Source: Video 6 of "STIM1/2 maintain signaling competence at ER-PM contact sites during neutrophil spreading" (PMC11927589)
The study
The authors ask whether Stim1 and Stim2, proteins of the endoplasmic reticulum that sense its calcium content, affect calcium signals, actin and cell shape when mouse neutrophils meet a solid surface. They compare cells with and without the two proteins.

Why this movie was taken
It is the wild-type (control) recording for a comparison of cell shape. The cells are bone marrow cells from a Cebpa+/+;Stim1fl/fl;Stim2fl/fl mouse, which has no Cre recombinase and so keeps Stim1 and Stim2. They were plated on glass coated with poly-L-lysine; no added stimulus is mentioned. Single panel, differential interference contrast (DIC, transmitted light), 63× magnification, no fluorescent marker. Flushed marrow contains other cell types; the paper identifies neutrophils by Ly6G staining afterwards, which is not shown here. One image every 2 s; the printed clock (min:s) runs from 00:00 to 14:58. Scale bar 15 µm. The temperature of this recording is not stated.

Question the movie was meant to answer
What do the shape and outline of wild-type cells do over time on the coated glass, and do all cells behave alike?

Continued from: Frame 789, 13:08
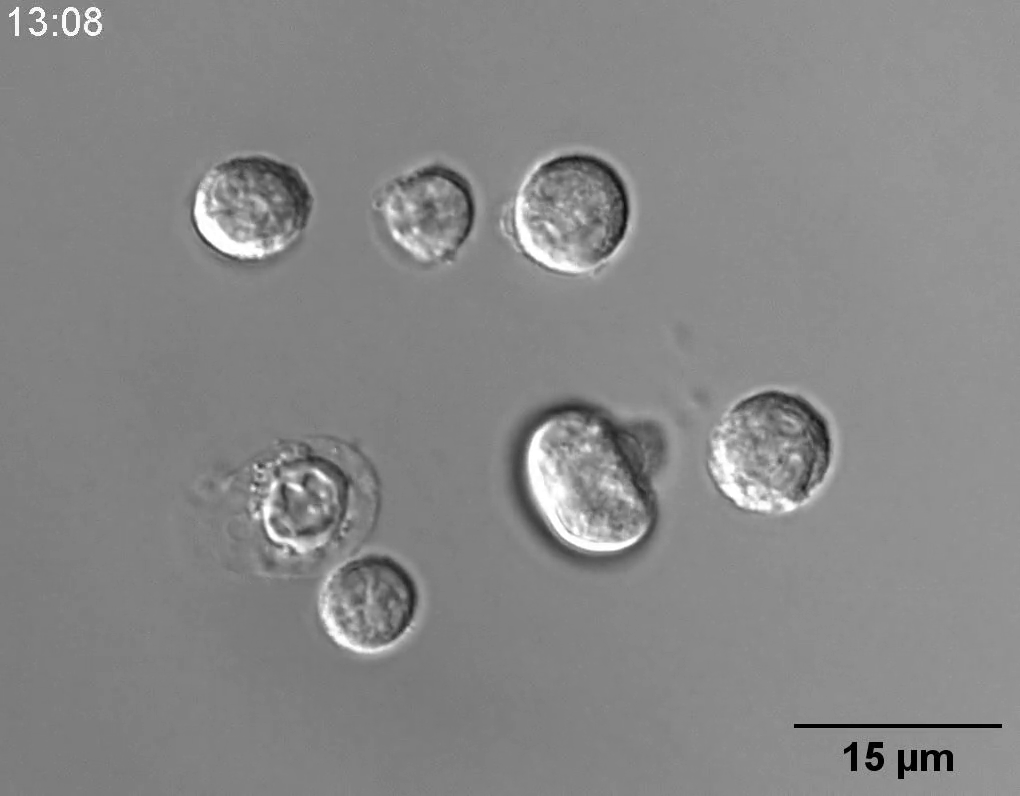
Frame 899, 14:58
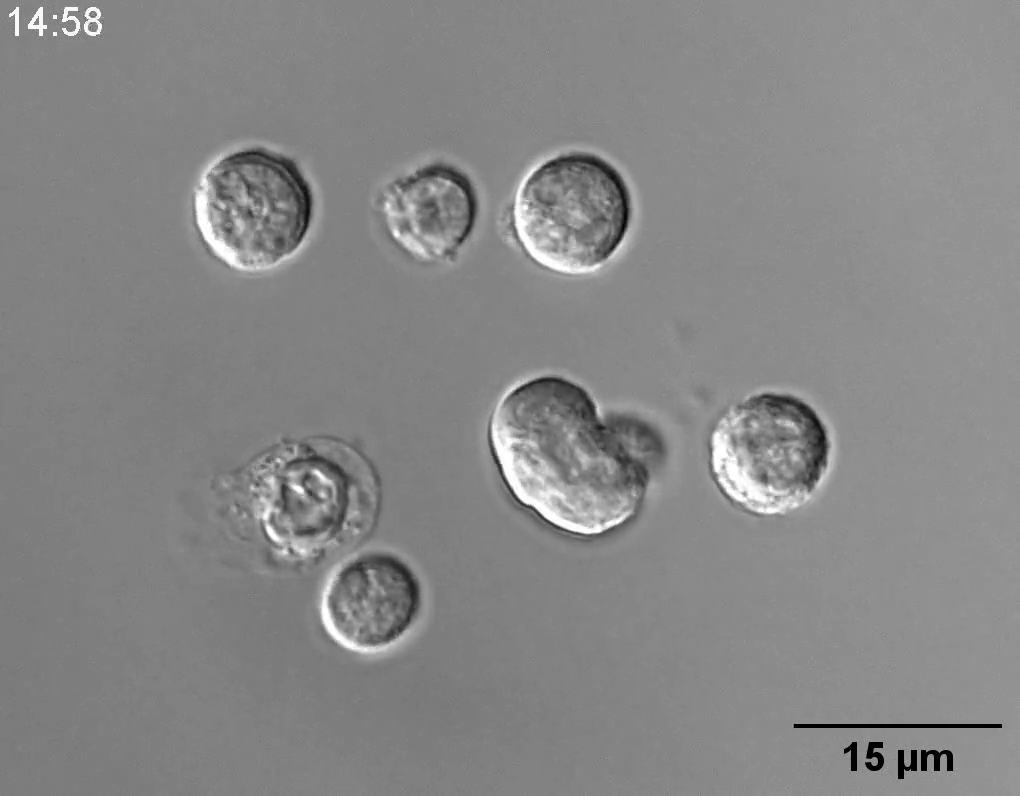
The first cell moves its mass away from the anchored tip, reversing the shift seen before 13:08. One end of its body pushes out beside the tip by about 13:40, then the far edge advances roughly 2 µm, and the indentation moves from one flank of the tip to the other. The outlined area stays nearly constant, so the cell redistributes its contents rather than spreading. The dark border of the raised body thins, but the focal plane lies above the glass, so this does not show that the cell settles onto it. The far edge stays smooth, which fits cortical contraction pushing cytoplasm outward, probably through actomyosin. At the end next to the tip a thin, uneven fold stands out from about 13:50 to 14:35 and then smooths away, perhaps a short-lived membrane ruffle. The earlier gathering into one body was only temporary.

The seventh cell rounds up, turns angular around 13:56 and again, squatter, around 14:40, then is round within 18 s, at nearly 9 µm. Such quick reversals support active cortical tension. The large round cell's bulge lasts most of the interval, longer than a typical bleb.

The other cells hold their outlines. These control cells therefore do not behave alike: some remodel repeatedly, others stay round, and none crawls away. Without Ly6G, cell type may explain part of that difference.

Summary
Marrow cells settle onto poly-L-lysine, are probably held by its charge, and then reshape to different degrees. Before any landed, two bodies were swept overhead (about 00:40 and 00:58). The first cell landed at about 02:00; its contact widened quickly and then slowed, which fits passive flattening against membrane and cortical tension. Seven cells had attached by about 11:30.

Most stayed rounded. The first cell joined a side protrusion to its main contact by about 03:00, then shifted its contents between lobes from about 05:56, with the lobe emptying at about 09:10 and 10:36. The second was angular until about 06:20, then round, and went from round to oval and back between 09:20 and 13:08; the seventh alternated between round and angular after landing. Actomyosin tension probably drives these reversals, but DIC cannot show it. The fifth refracted light weakly even before it landed and flattened by about 07:08; it may be dying.

One limit: the stuck particles blur steadily from about 03:40, so the focus rises above the glass. Later outlines show cell bodies rather than contacts, and slow widening of round cells cannot be read as spreading.

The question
The movie answers partly. The cells do not behave alike. At 08:42 and 14:58, round cells about 7–9 µm wide sit beside a constricted or bean-shaped cell, a small irregular one and a flattened one. Over time, the first, second and seventh cells remodel reversibly, while the third and sixth stay nearly round. No broad leading lamella or sustained crawling appears in the intact-looking cells; the nearest is a brief thin fold on the first cell (about 13:50–14:35). This is not the limit of the genotype: in a companion wild-type recording with labelled actin, a neutrophil pushes out a broad front sheet within about a minute.

Cell identity is unknown without Ly6G, only seven cells are seen, and they landed at different times. The movie alone cannot say what Stim1 and Stim2 contribute. The companion knockout recording also contains both round and irregular cells, so the comparison needs counts from many cells.

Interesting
1. The first cell's contents move back and forth across a constriction, with two emptyings about 85 s apart. This could be contractile, perhaps calcium-linked, activity. I am fairly sure of the exchange of volume, but not of a rhythm or of a single cell. In the companion recording, actin gathers in the constricted rear of a polarised neutrophil, so the anchored lobe could be a failed rear. A membrane dye, a calcium indicator, labelled myosin and a myosin inhibitor would test this.

2. The fifth cell has a nucleus-like body in a pale skirt, whose edge on one side turns from angular to smooth and rounded by about 11:40. Rupture, death or early extracellular trap release could explain it. Death, probably under way before landing, is likely; trap release is speculative. Propidium iodide, a DNA dye and citrullinated histone staining would help separate these.

3. Several cells hold to the glass for minutes without spreading, although neutrophils in other work can spread on glass in under 100 s (PMC5575107). Charge-based capture may not be enough to trigger it; immaturity or another cell type could also explain this. I am moderately confident of the lack of spreading, given the focus. Ly6G and maturity markers, contact imaging by TIRF or interference reflection, and integrin ligand versus poly-L-lysine would test it.

